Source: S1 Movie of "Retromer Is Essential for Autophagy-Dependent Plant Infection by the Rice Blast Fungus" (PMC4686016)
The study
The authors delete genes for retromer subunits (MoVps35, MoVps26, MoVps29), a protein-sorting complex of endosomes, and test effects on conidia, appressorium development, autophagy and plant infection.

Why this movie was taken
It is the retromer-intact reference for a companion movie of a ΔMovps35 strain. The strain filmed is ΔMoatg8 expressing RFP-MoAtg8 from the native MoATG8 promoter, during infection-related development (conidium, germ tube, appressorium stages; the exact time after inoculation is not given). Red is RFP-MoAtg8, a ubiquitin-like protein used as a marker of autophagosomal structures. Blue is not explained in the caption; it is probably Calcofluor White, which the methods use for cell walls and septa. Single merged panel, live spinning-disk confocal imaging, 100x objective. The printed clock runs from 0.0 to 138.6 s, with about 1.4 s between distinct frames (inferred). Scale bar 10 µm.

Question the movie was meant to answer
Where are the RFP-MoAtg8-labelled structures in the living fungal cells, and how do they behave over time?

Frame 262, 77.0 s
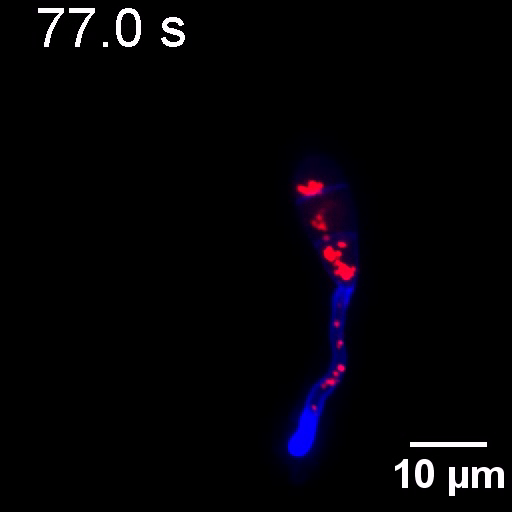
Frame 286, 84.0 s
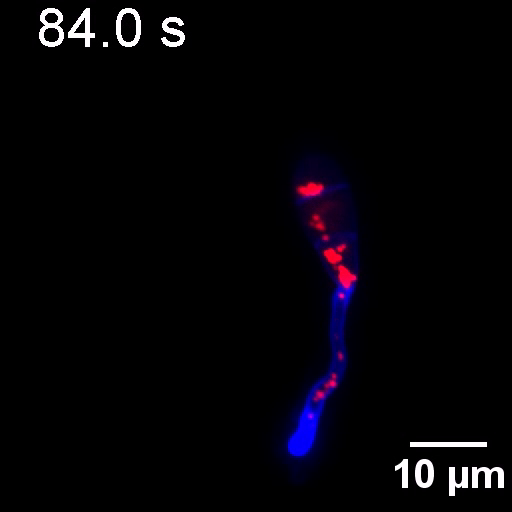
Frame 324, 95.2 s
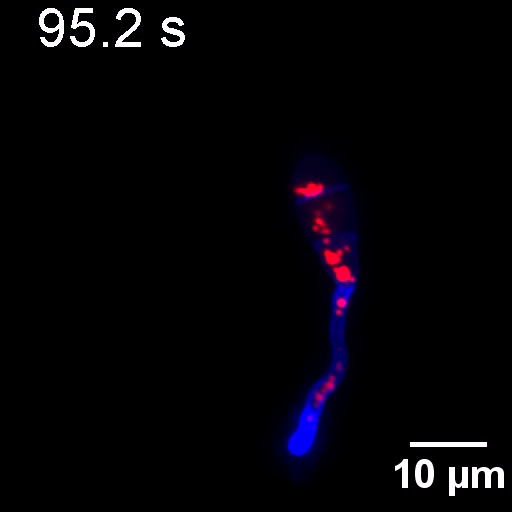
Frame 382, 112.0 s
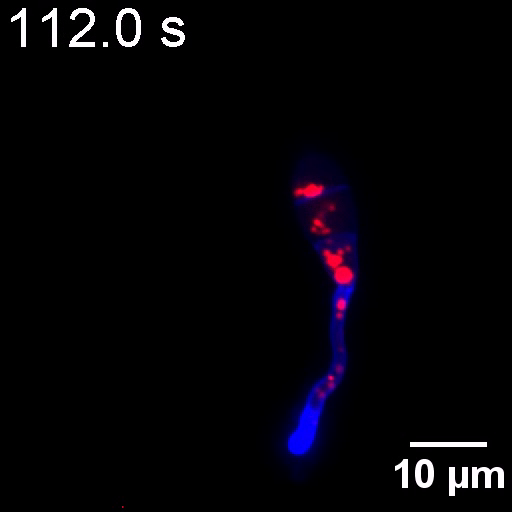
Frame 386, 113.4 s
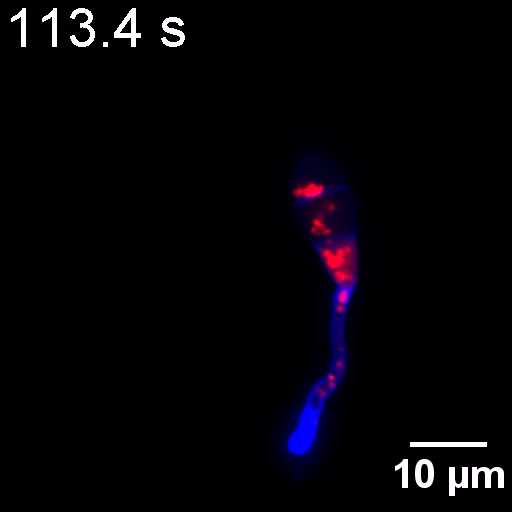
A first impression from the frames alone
The wall stain may start filling the doomed cell before its vacuole bursts, around the first surge. Seen: up to about 71-78 s the tube-bearing cell shows little internal signal from the probable Calcofluor stain. From about 82.6 s (frame 284), and clearly at 91-106 s, its interior looks more uniformly stained, with an edge at the septum. The middle cell does not change this way. My notes dated the rise only after the 113.4 s rupture. Inference: if the earlier onset is real, the plasma membrane became permeable about 30 s before the large vacuole failed. The order would then be surface leak, cytoplasmic surges, compartment rounding, bursting, rather than vacuole rupture killing the cell from inside. Alternatives are new wall material, a depth shift, or bodies moving away and uncovering faint stain. This is judged by eye from contact sheets.

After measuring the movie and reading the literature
Spore cell gains blue stain before compartment bursts
In one filmed rice blast germling, the spore cell bearing the germ tube began to brighten with the blue stain about 34 seconds before its large red compartment burst, while its dividing wall bowed inward, so the cell probably lost pressure first, but whether dye truly leaked in remains unproven.

What is not shown comes first. No membrane-impermeant dye was used, pressure was not measured, and the blue stain is only probably Calcofluor. Everything concerns one germling with one clean rupture.

The first reader's timing holds. In a body-free part of the tube-bearing cell, blue stays at 46.2 ± 0.6 levels from 42 to 77 s and reaches 59.6 just before the large red compartment empties at 113.4 s. Its onset is 78 s (75.9-79.4); other parts of the cell start at 70-76 s. Steps at 79.8 and 92.4 s exceed any at 25-71 s and coincide with surges of the red bodies; the one at 105 s is weak against the ramp. The middle cell gains 3-9%, and the end cell nothing. Red bleed is too small to matter before rupture.

The cell also seems to lose pressure. Its septum bows toward it, bodies in the tube jump tipward at about 80 s, and at 105 s the tube narrows as its tip retracts. Some measurements do not fit. The tube-bearing cell itself does not narrow, the tube does not narrow at the first two surges, the tip made a similar move at 50-58 s without any event, and the middle cell starts widening only at about 86 s. I give pressure loss before rupture about 65%.

Dye entry is close to even. The rise extends beyond the domed septum, but blue over the still-intact red body rises as well, as haze from moved walls would do. The tube lumen barely changes, and its wall stops fading too, so it does not help. The rise steepens after rupture, from 0.48 to 0.75 levels/s.

The ΔMovps35 movie gives weak support. Its septum band broadens at 51-53 s with a red rearrangement, but after bleed correction no blue rise accompanies that collapse. A small rise, 17.9 to 22.3, precedes a second event at about 138 s.

The paper describes S1 only as autophagosomes fusing with and leaving vacuolar structures. The RFP-MoAtg8 figures opened (5, 7, 8, S6, S10) show stills, other markers or blots. The nearest work opened reports sequential conidial death with plasma membrane lipid oxidation over hours, and leak before vacuole failure is known in dying rice cells. What is left as new is a second-scale order in one blast germling. Light or dye injury is a plausible but untested cause. The end of this reference movie should not be taken as normal autophagy without a check by impermeant dye, with and without Calcofluor.

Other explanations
1. Geometry only: a bowed septum and tilted walls raise out-of-focus haze with no dye entry. For: septum and outline changes measured; blue over the intact red body also rises; side and dome boxes start rising at 70-76 s. Against: boxes beyond the dome rise by 10-14 levels. Likelihood 0.38, nearly level with entry.
2. Focus or depth shift. For: spore moves about 1 px from 88 s; end and middle outlines widen. Against: end-cell blue flat, middle +3 to +9%, upper septum width nearly unchanged at two of three columns. 0.08.
3. Red bleed. Excluded before 113 s by the measured bound. 0.01.
4. Bodies moving away and uncovering stain. The main box was already body-free with steady blue at 42-77 s. 0.05.
5. Compression or display scaling. Change confined mainly to one cell, repeats identical. 0.02.
6. New wall or plug material. Too fast and spread too evenly. 0.05.
As to order: another, unmarked vacuole may have failed first. No red rise in body-free cytosol before 113.4 s, but RFP cannot report a vacuole it does not label. 0.15-0.2.

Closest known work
Nearest opened: PMC12176895 (passages). Wild-type conidial cells die in sequence, with oxidized lipids at the plasma membrane of the dying terminal cell at 7 hpi and trypan blue scored at 24 hpi. Same: single conidial cells die, with a plasma membrane lesion. Differs: hours, terminal cell first, developmental, no order against vacuole rupture. 
PMC4802709 (passages): in dying rice cells, PI-stained nuclei occur while the vacuole still excludes fluorescein, so membrane leak before vacuole failure is already known in plant cells. 
PMC12089313 (passages): review of conidial death; no second-scale order in the passages read. 
PMC3968744, PMC8623074 (abstracts only): defensin plasma membrane lysis; vacuole permeabilization by a dye in yeast. 
Left as new: the second-scale order in one blast germling, with septum bowing. No paper found gives it.

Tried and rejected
Red bleed, whole-field change, frame repeats and uncovering by moving bodies were measured and do not explain the rise. Dropped from my first version after a check: the tube lumen as independent evidence of entry (the wall trace turns too), a smooth rise through rupture (it steepens), a sharp 79.8 s onset (70-80 s by box), and a stain rise at the S2 collapse (absent after bleed correction). Phase correlation was unreliable after 122 s, so edges and septum positions were used. The left strip of the cell was too crowded with red. Blue in red body versus cytosol could not separate entry from haze. S2 tube width was not interpretable. The septum-bulging literature search found no close match.

